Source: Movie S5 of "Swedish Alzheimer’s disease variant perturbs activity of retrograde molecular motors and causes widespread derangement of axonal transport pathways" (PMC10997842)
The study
The authors grow human neurons from H9-derived neural stem cells and film cargo moving in their axons, to test whether the Swedish familial Alzheimer's disease variant of the amyloid precursor protein (APP) affects axonal transport.

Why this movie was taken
It belongs to the comparison of normal APP (tagged with GFP, Movie S4) and Swedish-variant APP (tagged with the red protein tRFP), put into separate cultures by lentivirus and filmed live at about 40 days of differentiation. By its number and the text, this file is the Swedish-variant APP-tRFP movie; no label in the frames confirms it. Single panel, one channel in false colour (dark blue low, green to yellow high): bright spots are tagged APP particles. For the analysis, distal projections were kept only if later staining for pNFH showed they were axons. The methods give 2 frames per second for 30 s or 4 for 60 s; the roughly 60 distinct frames fit the first, but this is not stated for this file. The scale bar length and the direction of the cell body are not given.

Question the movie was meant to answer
Do the APP particles move along the axon, in which directions, how fast, and how many stay in place?

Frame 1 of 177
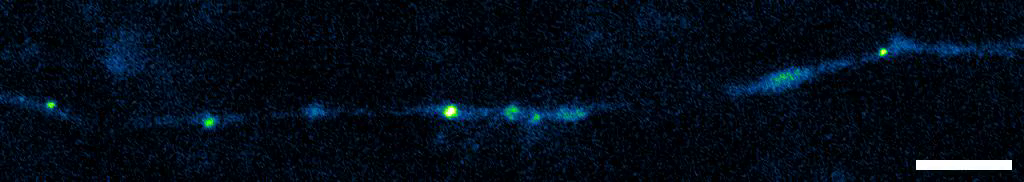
The neuron has spread its Swedish-variant APP-tRFP (identity inferred from the file number) unevenly along a thin distal process, with about half a dozen compact particles standing out from a faint, continuous signal. APP is a membrane protein, so these spots are probably vesicles or endosomes. From other work, APP leaves the Golgi in carriers that kinesin-1 pulls outward along microtubules, while dynein brings endosomes and lysosomes back to the cell body; a carrier may also pause or reverse. The Swedish change lies beside the β-secretase site and increases cleavage there, so a spot could hold full-length APP or only a tagged fragment, depending on where the tag sits.

One particle far outshines the rest and fills most of the local axon width, suggesting a cargo-rich organelle or several carriers too close to resolve. Two weaker particles sit nearby, next to a broader, diffuse patch; another spindle-shaped patch lies farther along, and both may be varicosities where membrane collects. The faint stretch between them probably holds little APP or leaves the focal plane.

A single frame cannot tell moving cargo from parked cargo, and without the cell body's direction, outward and return travel cannot be assigned. These positions are the baseline for movement.

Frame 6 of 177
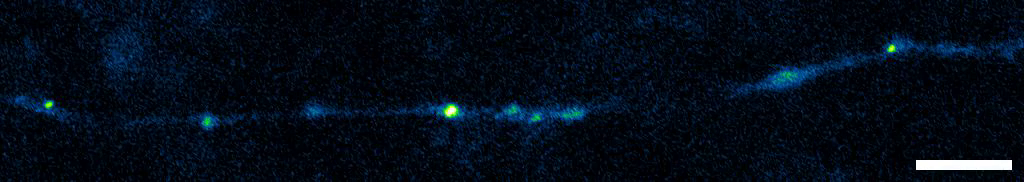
One APP carrier is probably under motor drive while most of the cargo stays parked. The compact particle beyond the spindle-shaped patch advances along the axon by about its own width, to the base of the bend, covering most of that distance in the second half of the interval. The brightest particle holds its position, so drift of the whole field does not explain the step. A slow start followed by a longer step would fit a carrier leaving a pause, with kinesin or dynein taking hold, but so short a run could still be local jiggling.

The particle at the opposite end of the visible axon shifts slightly the other way and then stops, too little to call transport. The bright particle, its two weaker neighbours and both diffuse patches stay in place, as expected for tethered or stalled membrane, though this interval is probably only about a second, and a pausing carrier would look the same.

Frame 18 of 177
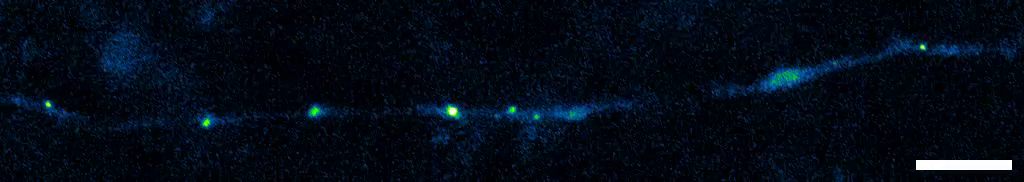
One APP carrier is now on a sustained, probably motor-driven run, which makes the local jiggling considered earlier unlikely. It rounds the bend and continues away from the brightest particle, covering about a third of the scale bar in small, similar steps without reversing. Even steps in one direction suggest that one motor type is winning, but kinesin or dynein cannot be chosen without knowing where the cell body lies. The carrier passes a faint APP patch at the bend and leaves it behind, so that membrane pool neither traps it nor visibly travels with it.

The other APP-bearing membranes stay parked. A faint patch between the brightest particle and the far end of the axon becomes a compact, brighter spot, but no cargo is seen arriving. Its neighbours sharpen at the same time, so a focus change is more likely than local APP accumulation, though a small vesicle moving into focus could contribute.

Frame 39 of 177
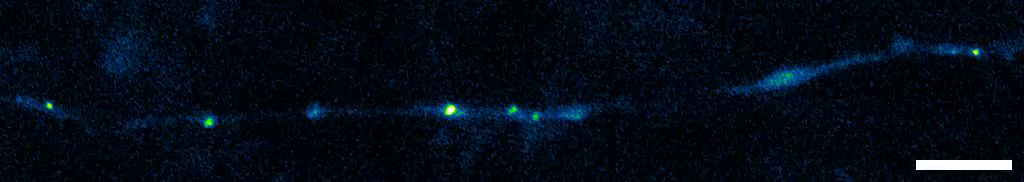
The moving APP carrier stays engaged with its motors, slowing just past the bend and then recovering its earlier pace, and it adds about half a scale bar to its run with no reversal. Its steps shrink to about half of those with which it had crossed the bend, then lengthen to roughly twice as much ground per frame. It may have been slowed by brief motor detachment, opposing motors, a microtubule end or crowding at that spot; the movie cannot separate these.

The other particles shift by less than their own width, as expected for tethered or stalled membrane. The spot that had become compact between the brightest particle and the far end fades back to a diffuse patch by about the middle of the interval, and no cargo is seen leaving along the axon. The spindle-shaped patch dims with it, while the sharp particles elsewhere stay bright. This fits a slight focus shift that affects only part of the axon's depth, rather than loss of APP from that place.

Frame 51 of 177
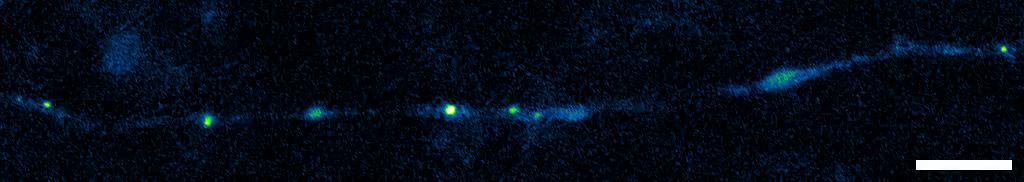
The APP carrier beyond the bend remains on its one-way run, covering a little over a quarter of the scale bar without reversing and nearing the edge of the filmed stretch. Its first two steps are short and the later ones lengthen to nearly twice that, so its speed still varies. One motor type probably keeps the upper hand while the number of engaged motors, or the drag on the carrier, changes; the frames cannot tell these apart. The carrier stays compact, with no visible splitting or fusion.

The diffuse patch between the brightest particle and the far end brightens and becomes compact again, only in the last frame, with no cargo seen approaching. Its return at the same place suggests a resident APP-bearing membrane moving in and out of focus rather than delivery and departure of carriers. The other particles only jitter around their positions, so parked cargo still predominates here.

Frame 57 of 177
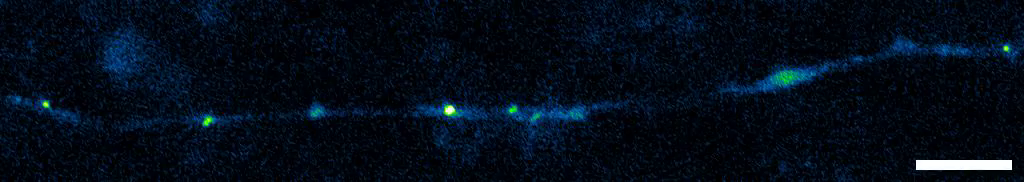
The APP carrier beyond the bend interrupts its run. It advances by less than its own width, then stops with a tiny backward shift no larger than the jitter of the parked particles, so this is a pause rather than a reversal. In the interval before, each step had been lengthening. The carrier stays compact and in focus, so it is not simply being lost from view. Its motors may have let go of the microtubule while a tether holds it, opposing kinesin and dynein may be balanced, or it may have met an obstacle such as a microtubule end. About a second of probable filming time cannot separate these, or show whether the stop will last.

The resident membrane between the brightest particle and the far end dims again, and the spindle-shaped patch looks somewhat brighter, but no cargo is seen leaving or arriving at either. Focus changes remain the likelier cause. For now, none of the visible APP cargo is clearly travelling.

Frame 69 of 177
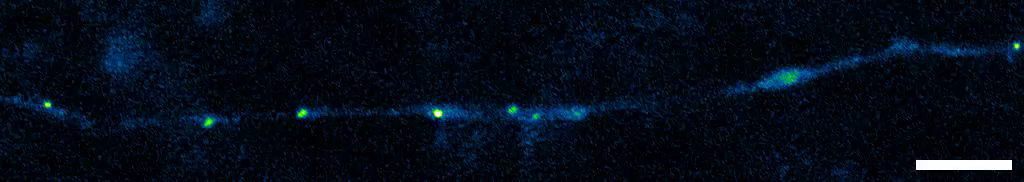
Two APP carriers that had looked parked now set off in the direction opposite to the carrier beyond the bend, so cargo moves both ways here. The particle between the brightest one and the far end leaves first, compact and brighter as it goes; the brightest particle follows, and its steps lengthen. Each covers only a tenth to a sixth of the scale bar, but their neighbours stay put, which rules out whole-field drift. From other work, axonal microtubules point plus-end outward, so kinesin probably drives one direction and dynein the other; which is which remains unknown.

The brightest particle shifts through its broad patch while the patch stays where it was, so its vesicle or organelle is probably distinct from that resident membrane. The other departure corrects my view of purely resident membrane there: at least part of it was paused, mobile cargo.

The carrier beyond the bend resumes its original direction, showing its stop was brief, but creeps slowly and barely advances in the last step.

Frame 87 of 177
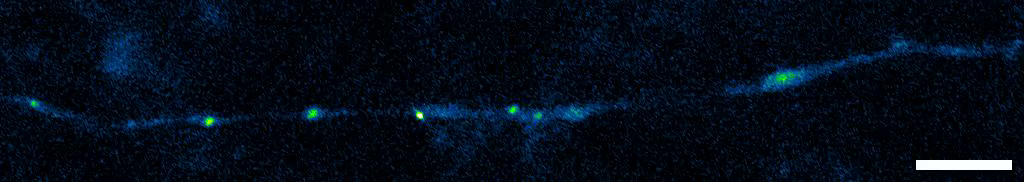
One APP carrier now changes direction, showing that both transport directions can act on a single organelle. The particle nearest the brightest one on the far-end side first edges onward, then turns and goes back about a tenth of the scale bar in uneven steps, cancelling nearly all of its recent run. Kinesin and dynein may both be attached and take turns, or recoil along a tether may pull it back. My earlier view of this particle as a departing carrier was too strong.

A much dimmer carrier shows what a committed run looks like. It waits near the brightest carrier's patch, then travels outward to the far end, covering about half a scale bar in its last four steps, faster than any bright particle. It is near the detection limit.

The brightest carrier keeps its direction, reaching the edge of the resident patch, but its steps shorten by about half midway, perhaps through fewer engaged motors or more drag. The particle at the far end creeps the same way, then speeds up late, so it too was probably paused cargo. Beyond the bend, the first carrier pauses briefly, steps on to the edge and disappears, most likely leaving the field.

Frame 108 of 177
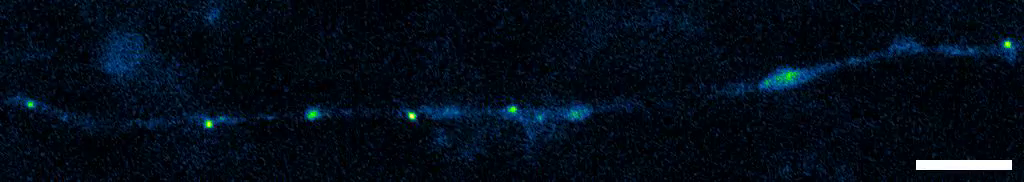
Two dim APP carriers now run in opposite directions along the axon's far-end half, showing that parked cargo does not block the track. One comes from the far end toward the bend, covers nearly a scale bar and passes a parked particle without stopping. The other keeps running outward for about three quarters of a scale bar, past the particle that had reversed. Their faintness suggests small vesicles with little APP.

A brighter carrier appears at the edge beyond the bend and moves inward, against the direction of the first carrier, in two similar steps of about its own width. It may be new cargo driven by the opposite motor type, or the first carrier returning after a reversal. A very faint particle precedes it inward by about a third of a scale bar.

The brightest carrier keeps its direction but mostly creeps, covering less than a tenth of the scale bar. The far-end particle advances, jumps back and advances again while its neighbours hold still, so my reading of it as departing cargo was too strong. It is probably tethered or under opposing motors. The particle that reversed earlier barely moves, and the bright cargo remains mostly parked.

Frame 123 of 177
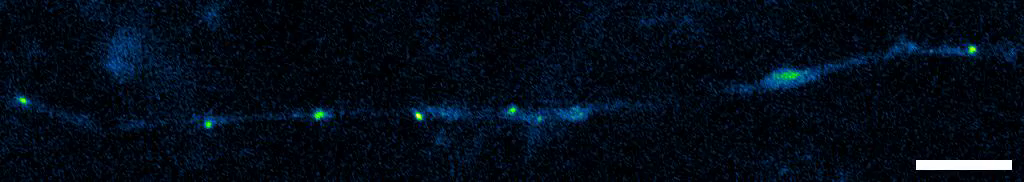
Two dim APP carriers meet and pass each other between the parked particles on the far-end side, so the axon carries both directions at once in the same stretch. The inward one covers about three quarters of a scale bar and the outward one about half. Neither visibly slows at the meeting, which fits separate microtubule tracks, though they briefly cannot be resolved.

The brighter carrier beyond the bend continues its motor-driven inward run, over a third of the scale bar in fairly regular steps, without pausing or turning. This still cannot show whether it is new cargo or the first carrier returning.

The brightest carrier reverses. It creeps onward, stalls for about one step, then goes back about a seventh of the scale bar in two similar steps, ending at the edge of the broad patch it had left. Its departure was therefore not a committed exit. Opposing motors taking turns would fit, as would recoil on a tether to that patch.

Its far-end-side neighbour creeps the same way by less than its width, while the far-end particle drifts outward with pauses. Compact particles elsewhere along the axon stay parked, so these opposite movements are not field drift.

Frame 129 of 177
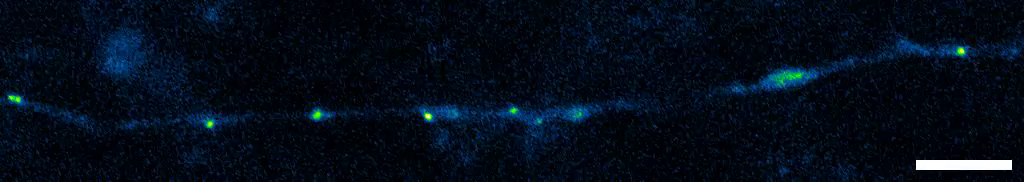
The brightest APP carrier sustains its reversal, which makes a motor-driven return more likely than simple elastic recoil. It travels another tenth or so of the scale bar toward the bend in two nearly equal steps, a little shorter than those just after it turned. A stretched tether would normally spring back quickly and stop, although a slow, heavily damped recoil is not excluded. The carrier now lies alongside the resident patch, slightly to one side and still compact, so nothing shows that their membranes have fused.

The carrier beyond the bend continues inward in the opposite direction, but its second step is clearly shorter, perhaps from added drag or fewer engaged motors. At the far end, a second carrier appears to join the one there: in the last frame the spot resolves into two peaks and the bright signal nearly doubles, more than motion during the exposure would give. It probably came in from the nearby edge. The dim carriers reach the parked particles ahead of them and cannot be told apart from them. The other compact particles only jitter, so much of the bright cargo stays parked.

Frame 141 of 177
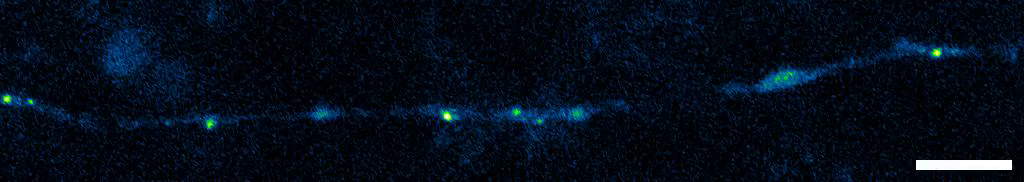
Two APP carriers probably pass each other at the far end of the axon, one leaving and one arriving. The pair merges into one spot, then separates: the brighter carrier continues toward the edge while a dimmer one moves toward the bend, covering about a sixth to a fifth of the scale bar. Their steady, opposite courses favour passing on separate tracks with different motors in control. A meeting after which each turns back would look similar. One organelle dividing is unlikely, because the local signal had risen when the pair first appeared.

The brightest carrier barely moves at first, then resumes toward the bend in uneven steps, about a fifth of the scale bar in all. Stopping and restarting strengthens the case for motor-driven return over tether recoil. The carrier beyond the bend approaches from the other side, slowing before a longer last step, and closes on a faint particle that lingers ahead of it.

The two dim runners emerge beyond the parked particles they had reached and keep their directions, so they were not captured there. The brightest carrier's far-end-side neighbour fades in place, probably by leaving focus; the dim carrier emerging beside it continues an earlier run and need not be part of it. The other compact particles stay parked.

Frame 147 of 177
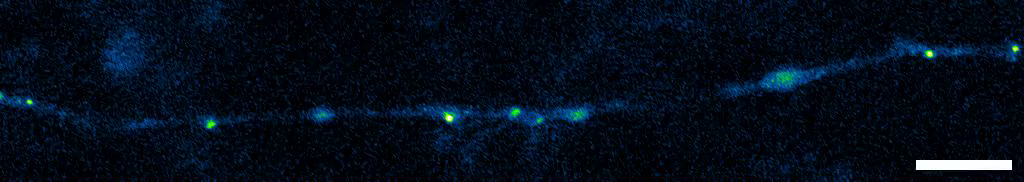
A second APP carrier enters from the edge beyond the bend, moving inward by about its own width, a single step that needs confirmation. The earlier inward carrier is still in view, so these are two separate organelles, and at most one can be the first carrier returning. At least one is therefore newly arriving cargo.

The earlier inward carrier takes one short step toward the bend, then stops. Loss of motor grip, a balance of opposing motors or an obstacle near the faint patch there could all hold it. The brightest carrier also halts, so its return was broken into bouts rather than continuous.

At the far end, the brighter carrier creeps out of the field, while its dimmer partner edges toward the bend, then slips back by about its own width. That makes its course less steady than I described; opposing motors or tethering may act on it, although passing still seems likelier than division. The remaining compact particles stay parked.

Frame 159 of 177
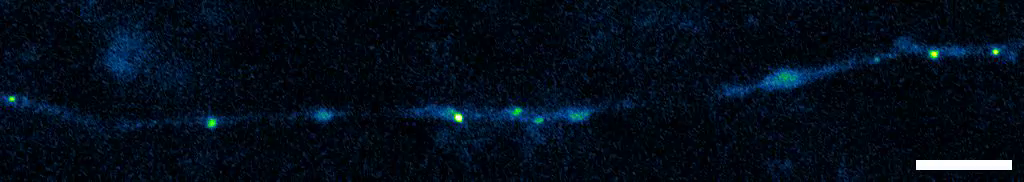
A small, dim APP particle runs inward alone past the bend while the brighter carrier behind it stays held. The particle, already lingering ahead of that carrier before it stopped, now shows between it and the faint patch, then covers about 40% of a scale bar to the bend's other side in a few long steps. Because it was there before the carrier arrived, splitting from it is unlikely, and the carrier shows no clear dimming. Both lingered just beyond the bend, so something local may slow cargo there. The carrier itself creeps back toward the edge by less than its width, so it is held rather than committed inward.

The second inward carrier's run is now confirmed: it covers about a fifth of a scale bar, slowing midway and then picking up. The brightest carrier resumes toward the bend by about a tenth, another bout of its return.

At the far end, the dimmer partner turns and follows the departed one outward by about a fifth. My account of two carriers passing on steady, opposite courses was too simple: this one switches direction, probably under opposing motors. The other compact particles stay parked.

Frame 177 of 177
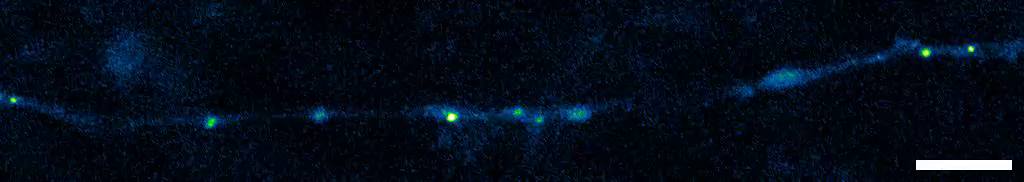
The movie ends with APP carriers still switching between pausing, short runs and reversals, which suggests that opposing motors or tethers hold many of them in check. The second inward carrier covers about a quarter of the scale bar, nearly stalls midway, then lengthens its last two steps and closes on the carrier ahead. That leading carrier stays put, then steps inward by about a tenth, so its hold was temporary.

The brightest carrier sits still, then turns away from the bend again in two short late steps, while its parked neighbours stay put. The far-end particle moves outward, pauses and returns to its start. The small dim particle stops just on the bend's other side and stays about there, flickering close to the detection limit, so its inward run was a short bout.

This axon moves APP both ways, but much of the cargo stays parked. Without the cell body's direction or the normal-APP comparison, none of this can be attributed to the Swedish change.

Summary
The axon keeps much of its bright APP in parked membranes, while some bright carriers travel or shuttle and a few much dimmer ones make longer, faster runs, probably pulled by kinesin and dynein on microtubules. At the likely 2 frames per second, the movie lasts about 30 s. From frames 1 to 51 (about 0–8 s), one carrier ran from the bend to near the filmed edge, over 1.2 scale bars. It paused around frame 57 and left view after about frame 75. From about frame 66 (11 s), the brightest carrier left its resident patch in the opposite direction. It reversed by frame 120, returned in bouts, and by frame 177 was back at its starting place along the axon, slightly to one side. Its far-end-side neighbour only made a short excursion and returned. Between about frames 78 and 150, two dim carriers ran in opposite directions past parked particles and crossed near frame 114. Carriers at the far end also switched direction, and one left the field. From frame 102 (about 17 s), two bright carriers came in from the edge beyond the bend, behind a faint one; the first stopped near the bend, and the second closed on it. Motor engagement thus seems intermittent for the bright cargo, with tethers or obstacles as alternatives.

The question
Partly answered. APP particles move both ways: frames 6–51 show a sustained run toward the edge beyond the bend, and frames 102–144 a run back. Anterograde and retrograde cannot be assigned without the cell body's direction. At 2 frames per second, both runs averaged about 0.14–0.15 scale bar per second; the dim carriers reached about 0.29 toward the bend and 0.21 toward the far end. The bar's length is needed to compare these with rat cortical neurons, where tagged APP moves at about 1–9 µm/s, mostly anterograde (PMC3889811). Three of the roughly six compact particles present at the start stayed in place throughout (compare frames 1, 51, 87, 141 and 177), plus the broad patches. Counting only bright particles overstates the stationary fraction, and shuttling ones make it depend on the threshold. The normal-APP movie (Movie S4) also shows parked particles and long runs both ways, so none of these behaviours is specific to the Swedish variant; one axon of each cannot show a difference in amount.

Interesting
Dim carriers run past parked bright ones and past each other without visibly stopping (frames 87–141). Bright particles may be larger organelles with more opposing motors or tethers, dim ones small transport vesicles. The passing is clear, the identities a guess. Film with endosomal, lysosomal and Golgi-carrier markers, and plot run length against brightness.

The brightest carrier leaves a resident patch and returns to about its original place (frames 51, 87, 141, 177). This could mean local docking or tethering. The return is clear, the cause a guess. Inhibit dynein or kinesin acutely.

Three carriers slow or stop at the same spot, about a third of a scale bar beyond the bend: the first dips in speed there (frames 18–24), a faint inward one lingers, and a bright inward one halts (from frame 144). A microtubule end is one candidate; in C. elegans axons, vesicles pause at such ends (PMC7873188). Confidence is low, with so few carriers. Map stops across many axons with labelled microtubules.

